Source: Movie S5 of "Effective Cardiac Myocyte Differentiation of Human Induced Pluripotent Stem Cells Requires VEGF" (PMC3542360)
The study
The authors put human induced pluripotent stem cell (hiPSC) lines of different origin through a heart-muscle differentiation protocol and examine the resulting cultures. Monolayers on Matrigel get Activin A and BMP-4 for 24 hours, then VEGF for 72 hours, then RPMI1640 medium with complete B27 supplement.

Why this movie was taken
It is the middle of three time points (Movies S4 to S6) for the line PCBC16iPS, made from neonatal human dermal fibroblasts with non-integrating Sendai virus and free of transgenes. The culture is about 16 to 17 days after the start of differentiation (worked out from the text). Single panel, transmitted light; no fluorescent marker is mentioned, and the yellowish colour is not explained. Magnification 25x; no scale bar, clock or frame interval is given, so real playback speed is unsure. No drug treatment is mentioned.

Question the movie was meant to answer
Does the cell sheet show any movement at this stage, and if so, where in the field and with what timing?

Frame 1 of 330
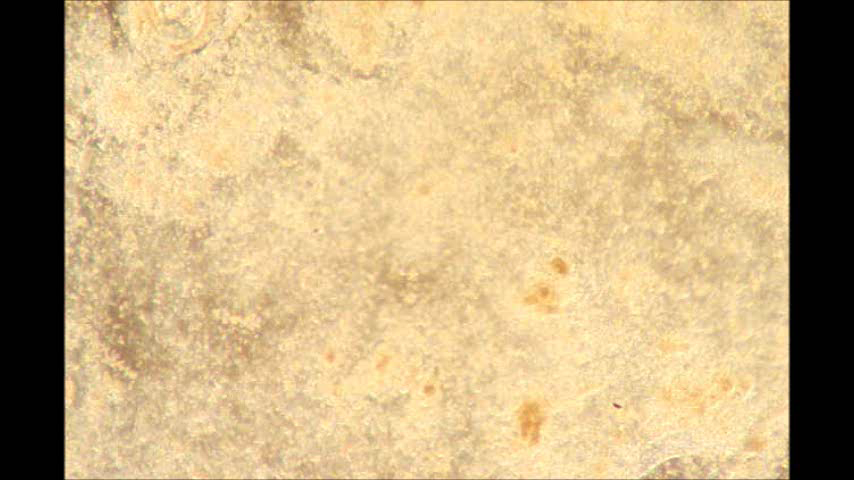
This is a sheet of human iPSCs two weeks or more into cardiac differentiation. In this protocol Activin A and BMP-4 push the pluripotent monolayer toward mesoderm, VEGF supports cardiovascular progenitors, and B27 medium sustains the emerging cardiomyocytes. Such cultures usually end up mixed, with myocytes among fibroblast-like, endothelial or other cells.

In working cardiomyocytes, each action potential opens L-type calcium channels, calcium release from internal stores (still modest in immature cells) adds to the rise, and sarcomeres shorten until calcium is pumped away. Immature myocytes often fire spontaneously, and gap junctions pass the depolarization on, so a coupled patch twitches together and tugs on passive neighbours. The movie tests whether this machinery is running here, which cells take part, and whether separate areas share one rhythm.

The cells have grown into a confluent, crowded layer in which single outlines can barely be made out. Darker granular tracts between paler areas suggest uneven thickness, probably from piling up of cells, and a rounded, ringed structure at one edge may be a fold or cyst. The scattered compact dense bodies are probably cell clumps or dying cells. Without a marker, texture cannot identify the myocytes, and one still frame cannot tell rest from contraction; it serves only as the reference position.

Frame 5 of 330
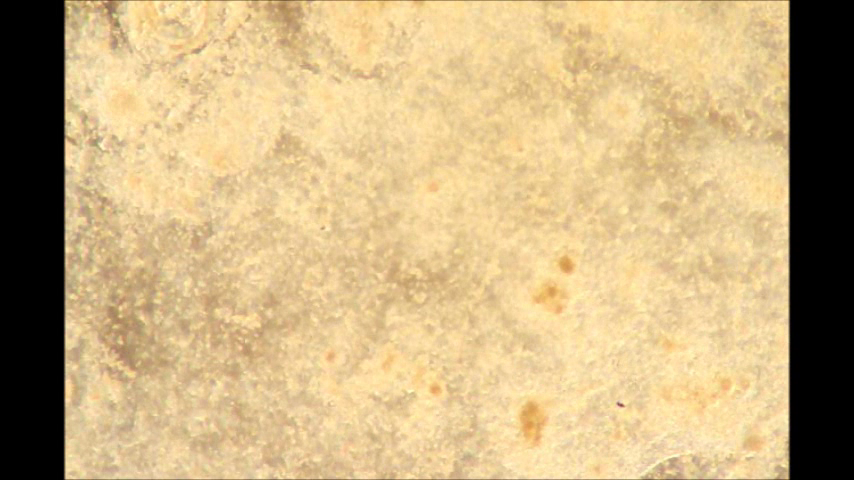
The sheet is deforming: its middle slides sideways, away from the darker granular tract on the far side of the centre from the paired dense bodies, while most margins stay almost in place. Contractile machinery is therefore probably running in at least some cells. The ringed structure and the granular tissue near the margin hardly move, so stage drift cannot explain the shift. A small dark mark beside the tract and a mark at the centre move off at once and are already slowing, whereas the upper of the paired bodies starts more gently and is still gaining speed. The large dense clump follows only weakly.

This is probably one phase of a beat, and relaxation fits best. Below the centre, one small mark stays nearly fixed while its neighbour moves away, so the tissue between them lengthens by about 8%, as expected if myocytes there or nearby are letting go and stretched tissue is recoiling. Cells on the opposite side pulling actively would look similar. The dense bodies are probably passive riders, so their displacement shows where force is transmitted rather than which cells generate it. A return and a repeat would be needed to establish rhythmic beating.

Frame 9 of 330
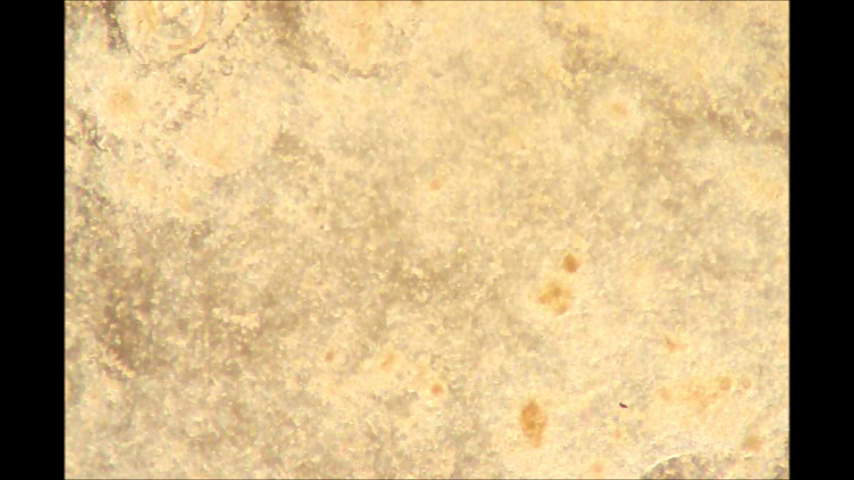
The recoil is running out, and the next pull has already begun on the granular side. The paired dense bodies keep sliding the same way, away from the granular tract, in ever smaller steps, and the central mark has almost stopped. The small dark mark beside the tract has reached its limit and turned back toward it, and the granular tissue near the margin is shifting outward, toward the edge. The ringed structure stays almost fixed and the large clump follows only weakly.

A slowing approach to a limit fits relaxation, in which calcium is probably being pumped back into stores and out of the cells, crossbridges detach, and elastic tissue settles toward its resting length. The tissue between the dark mark and the central mark lengthens by about 3% as the dark mark turns. It is therefore probably being drawn out by myocytes on the granular side, or beyond it, that start to shorten before the centre has come to rest. Different parts of the sheet are thus in different phases of the beat at the same moment. The return of the dark mark shows a recoverable deformation and not migration, though a repeat is still needed to show rhythm.

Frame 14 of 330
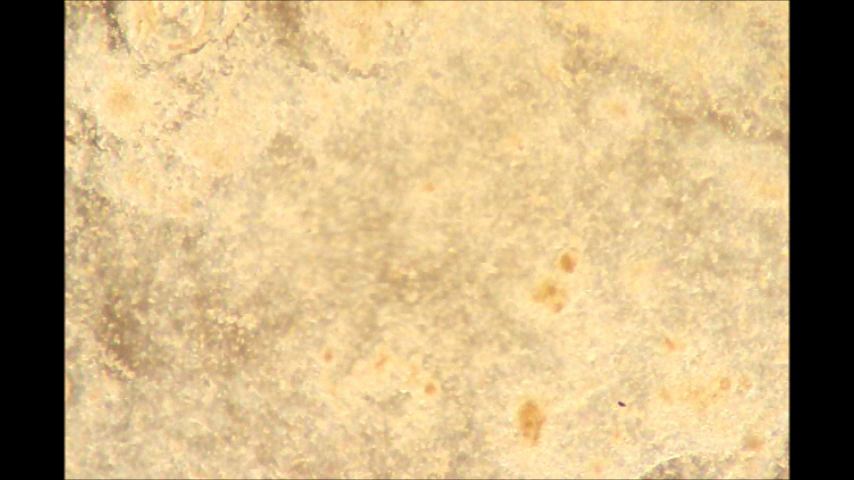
The sheet is now pulled toward the granular tract, and the pull begins on that side. Granular tissue near the margin reaches its own outward limit around frame 11 and is already coming back, while the dark mark, the central mark and the paired bodies are still being drawn toward it. After the slow recoil this gives both phases of a beat, though not yet a repeat. The pull starts gently and is fastest in the last two frames, which fits calcium rising and crossbridges recruiting across many myocytes in turn.

Strain locates the force better than displacement. The dark mark now travels furthest, the central mark less, the pair less again and the speck beyond it least. The tissue between the marginal granular patch and the dark mark shortens by about 5%, so myocytes probably contract there, and tissue from the dark mark through the centre to the pair is stretched. Below the centre, the tissue between the nearly fixed mark and its neighbour also shortens. The central texture smears along the same axis, consistent with rapid motion. The ringed structure stays put, and the pull has not visibly peaked at the centre.

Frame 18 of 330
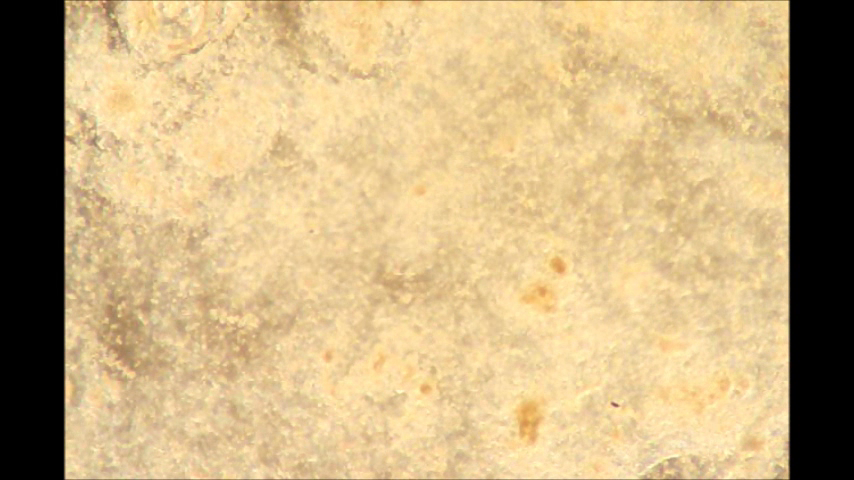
The beat is passing across the sheet rather than peaking everywhere at once. A small mark on the granular side starts back first, the central mark reaches its limit and has just reversed by the last frame, and the paired dense bodies are still moving toward the granular area, as is the small dark speck beyond them. The apparent stop just before the last frame is a repeated image, not a held contraction.

The tissue between centre and pair first stretches, then shortens to about its starting length. That fits myocytes nearer the granular side contracting first and stretching their neighbours, after which those neighbours probably contract in turn as depolarization arrives through gap junctions. Elastic recoil of the stretched tissue could produce the same sequence, so conduction is not proven. It does mean the central return may be partly an active pull from the pair's side, not only relaxation. The large clump follows the pull only weakly, and the ringed structure remains still.

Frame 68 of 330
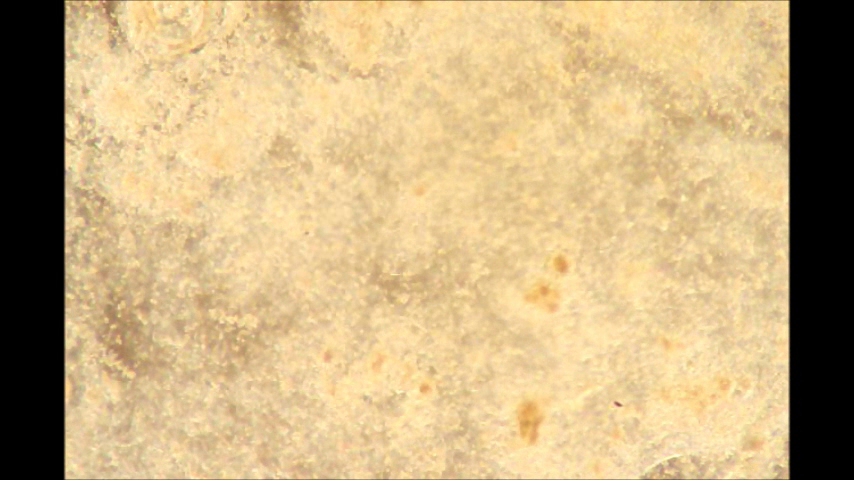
The sheet is now beating with a sustained rhythm. One full cycle takes about 17 frames, and the central mark returns to almost the same extreme positions without net drift, so the myocytes probably reset their calcium and crossbridges after each beat. The pull toward the granular area is quickest just before its end, when the texture smears. The return starts fast, then slows, as expected of relaxation with elastic recoil.

Each beat crosses the sheet in the same order. The granular tissue near the margin reaches its pulled limit first, the dark mark about four frames later, the central mark one or two frames after that, and the paired bodies and the speck last. In the beat of frames 28–38, shortening appears first at the granular margin, then around the dark mark, where tissue area falls by about 12%, then at the centre. Tissue ahead of this front, toward and beyond the pair, is stretched by about 5% first. The central tissue then falls below its relaxed size, which favours local contraction in turn over simple recoil, though compression by neighbours is possible. This fits a steady lead region at or beyond the granular margin, perhaps a local pacemaker. The clump follows weakly and the ringed structure stays still, with no second rhythm evident.

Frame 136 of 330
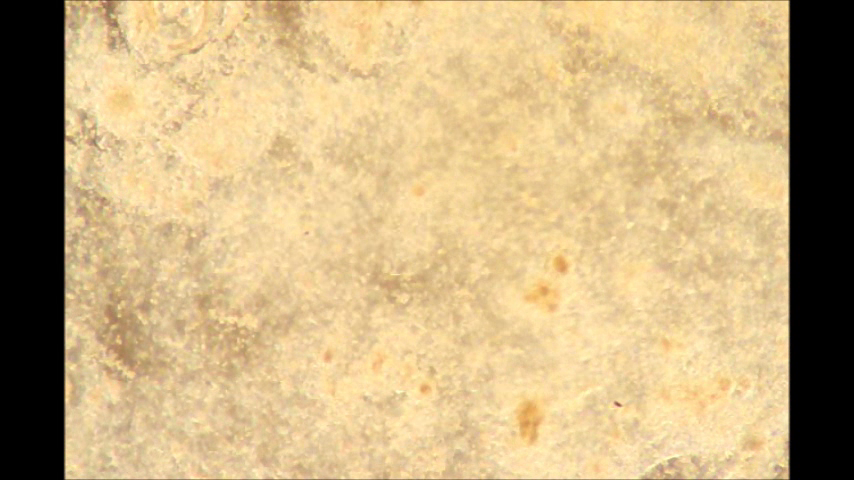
The sheet keeps the same beat with no visible change of state. A cycle still takes about 17 frames, and the two end frames lie four cycles apart at nearly the same phase, with the marks at nearly the same positions. The three beats between them all occur on time and with the same reach, so the rhythm has not quickened, slowed, skipped or run down. Such regularity probably reflects intrinsic pacemaking: in immature hiPSC myocytes, funny current and weak resting potassium current are held to cause spontaneous activity (PMC8235371), and sodium-calcium exchange may help carry the membrane to threshold.

The dark mark still leaves its relaxed extreme before the central mark does, stretching the tissue between them. As the pull ends, the dark mark returns while the paired bodies are still being drawn toward the granular side. The same order therefore persists, as expected of a stable focus or of fixed stiffness and drag. The beat also reaches the granular-side margin and, weakly, the large clump, so motion is not confined to the centre. The ringed structure hardly moves, and that corner seems uncoupled, non-contractile or firmly anchored.

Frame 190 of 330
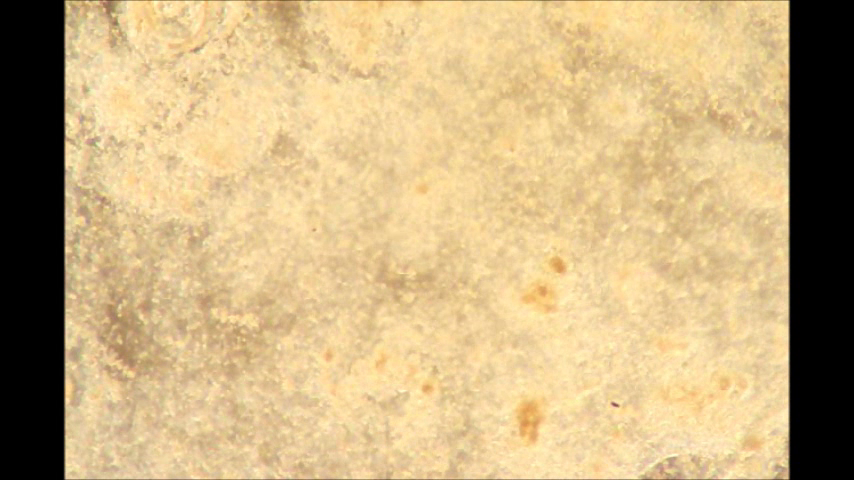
The sheet keeps beating in the same stable state. Two points one cycle apart, about 17 frames, nearly superimpose, so the myocytes show no sign of fatigue, speeding up or remodelling. At 16 to 17 days they are probably still pacing themselves and clearing calcium fully between beats.

Relaxation remains fast at first, then slows, and the next pull starts gently and is quickest near its end. The dark mark again turns before the central mark, and the paired bodies turn last, so the tissue between the first two is longest late in the pull. That makes it unlikely that shortening between these marks starts the beat. The dark mark travels about as far as the central one, whereas the granular patch next to it moves less. This suggests the early-contracting myocytes lie beyond the dark mark, toward the granular side. Of the small marks below the centre, only the one nearest the granular side is nearly fixed, while its two neighbours travel about three times as far. Force therefore falls off steeply at that one spot, either because its cells are passive or because they are more firmly anchored.

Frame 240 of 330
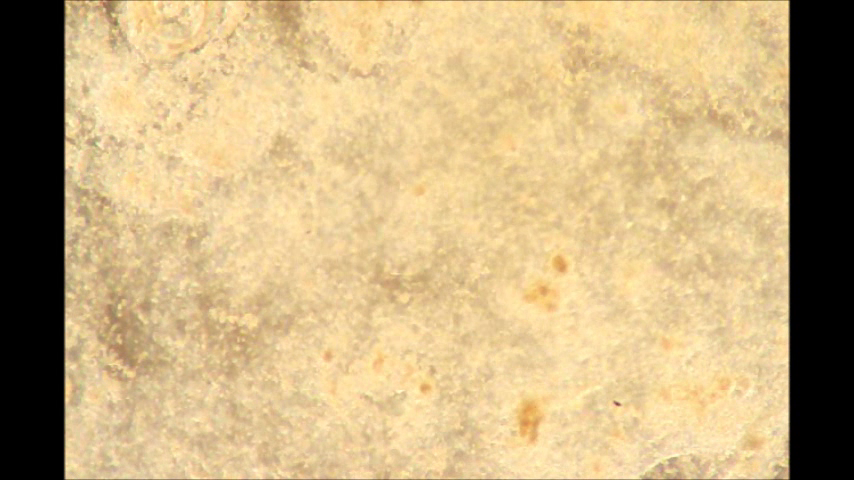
The sheet keeps its stable beat, and this cycle suggests that the centre is moved in two steps. Frames 223 and 240, one 17-frame cycle apart, show the marks at almost the same positions, so rhythm and reach have not visibly changed.

As the pull begins, the dark mark leads, the central mark follows slowly and the tissue between them lengthens. This is probably passive drag by myocytes beyond the dark mark. Then the dark mark turns back while the central mark makes its fastest move toward it, and the stretched tissue shortens within about two frames.

That late surge may be local myocytes firing in turn, which adds to the frame 190 note: shortening here probably does not start the beat but may finish it. The tissue ends slightly shorter than at the relaxed extreme, which favours active shortening, though the difference is small and elastic recoil could explain most of it. The paired bodies still turn last.

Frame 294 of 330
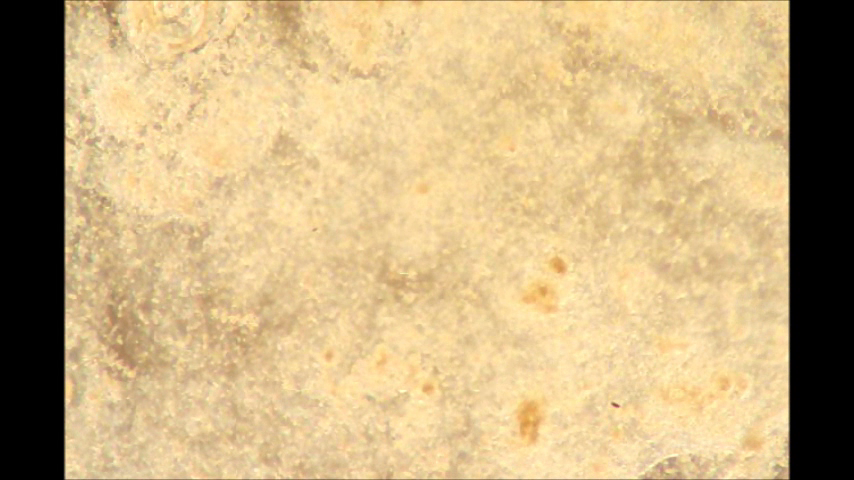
The sheet keeps the same stable beat, with its 17-frame rhythm, reach and order of movement unchanged. The new detail is what follows the late surge: the tissue between the dark and central marks stretches during the pull, shortens within about two frames, then stays a few percent below its relaxed length while both marks move back together. It lengthens slowly toward the next rest. Simple recoil would tend to stop at rest length, so this strengthens the case for local myocytes holding a brief contraction, though compression by neighbours remains possible. The paired bodies still lag, remaining near their pulled extreme as the centre returns.

Below the centre, the nearly fixed mark and its travelling neighbour repeat their part as well. The tissue between them shortens by about 13% with each pull, more than the tissue at the centre does, so contracting myocytes probably lie there or border an anchored, passive zone.

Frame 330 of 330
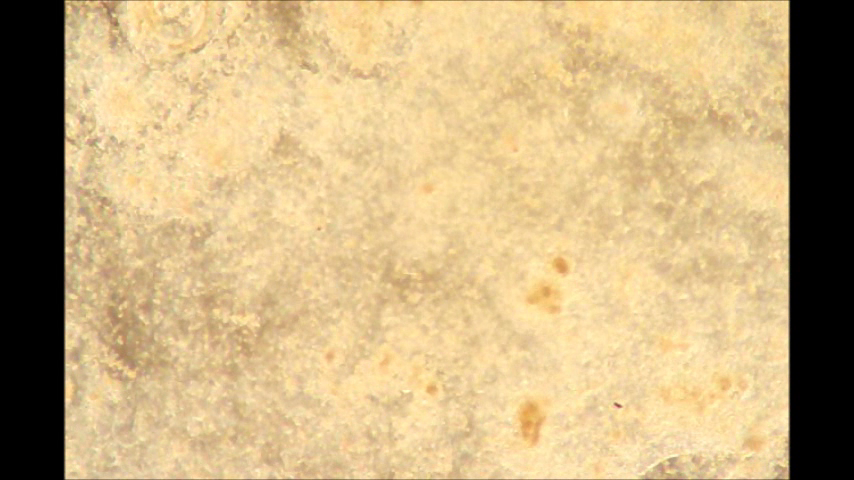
The sheet is still beating in the same stable state when the recording ends, partway through a relaxation. Frames 313 and 330, one 17-frame cycle apart, nearly coincide, so the myocytes show no visible rundown. The order also repeats: the dark mark leads the pull, its tissue link to the central mark lengthens, and a late surge of the central mark shortens it again. That tissue stays about 3% below its relaxed length during the return, as in the previous cycle, supporting brief local contraction without excluding compression by neighbours. The paired bodies are only just starting back at the end.

The central tissue rests for only about four frames and spends about half the cycle returning. Relaxation therefore fills much of the interval between beats, perhaps because immature myocytes clear calcium slowly, though elastic and viscous drag also set its pace.

The movie therefore shows regular, regional movement with a repeatable sequence. Without a known frame interval, it gives no beats per minute, and without a voltage or calcium signal it does not prove conduction.

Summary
The sheet behaves as a spontaneously beating, probably coupled patch of hiPSC-derived cardiomyocytes. In such cells generally, membrane drift to threshold opens calcium channels, sarcomeres shorten, and calcium removal lets them relax. The film opens during a relaxation: the centre moves away from the granular tract in frames 1–9, then is pulled toward it in frames 10–17. The cycle repeats about every 17 frames, with 19 pulls and none skipped.

Each beat crosses the field in order. Tissue near the granular-side margin reaches its pulled limit first, the dark mark about four frames later, the central mark next and the paired bodies last. A front of shortening follows the same path, with stretched tissue ahead of it. The central tissue is dragged slowly, then surges (frames 223–240), and stays about 3% short during the return (frames 294 and 330). The order persists to the end without visible fatigue or drift. It fits a steady lead region with later local contraction, but elastic recoil and viscous drag could produce part of it. No frame identifies a cell type, voltage or calcium change.

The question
Yes, the sheet moves, and the movie shows this clearly. The movement is rhythmic and reversible. It is strongest in the central tissue, somewhat weaker at the paired bodies, slight at the granular-side margin and the large clump, and near zero at the ringed structure. Frames 1–18 show return and pull; frames 223 and 240, and 313 and 330, each one cycle apart, show the repeat. Relative timing is answered well: about 17 frames per beat, granular side first, six to eight frames to cross the field. Absolute timing is not, because the frame interval is unknown and one image in five is a repeat, so a beat holds only about 14 distinct images. For comparison, the same line's Movie S4 repeats about every 46 frames with weak motion, and Movie S6 about every 16, which suggests faster beating later if all were filmed alike. Which cells generate the force is only inferred.

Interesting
First, the granular-side margin makes a brief excursion, roughly frames 8–15, that peaks around frame 11, before the centre's fastest pull. This could be near the pacemaker site or simply an early-contracting area; excitation may enter from outside the field. I am sure of the timing, unsure of the cause, because in other hiPSC sheets the order of contraction need not match the order of excitation (PMC7511828). Voltage or calcium imaging, with contraction blocked by blebbistatin, would show where excitation starts.

Second, the central tissue first stretches, then shortens below rest length. This could be delayed local contraction after passive stretch. I am moderately sure, as neighbours could compress it, and uneven contraction on rigid dishes also gives multiphasic motion even where action potentials are identical (PMC9299844). Calcium and strain imaged together, or a cut isolating this region, would test it.

Third, one small mark below the centre stays nearly fixed while its neighbours move, so the tissue between them shortens by about 13% each beat. It may mark stronger anchorage or a non-muscle patch. I am sure of the strain difference, not its cause. Staining for troponin, vintin-free myocyte markers aside, vimentin and focal adhesion proteins after filming would help.

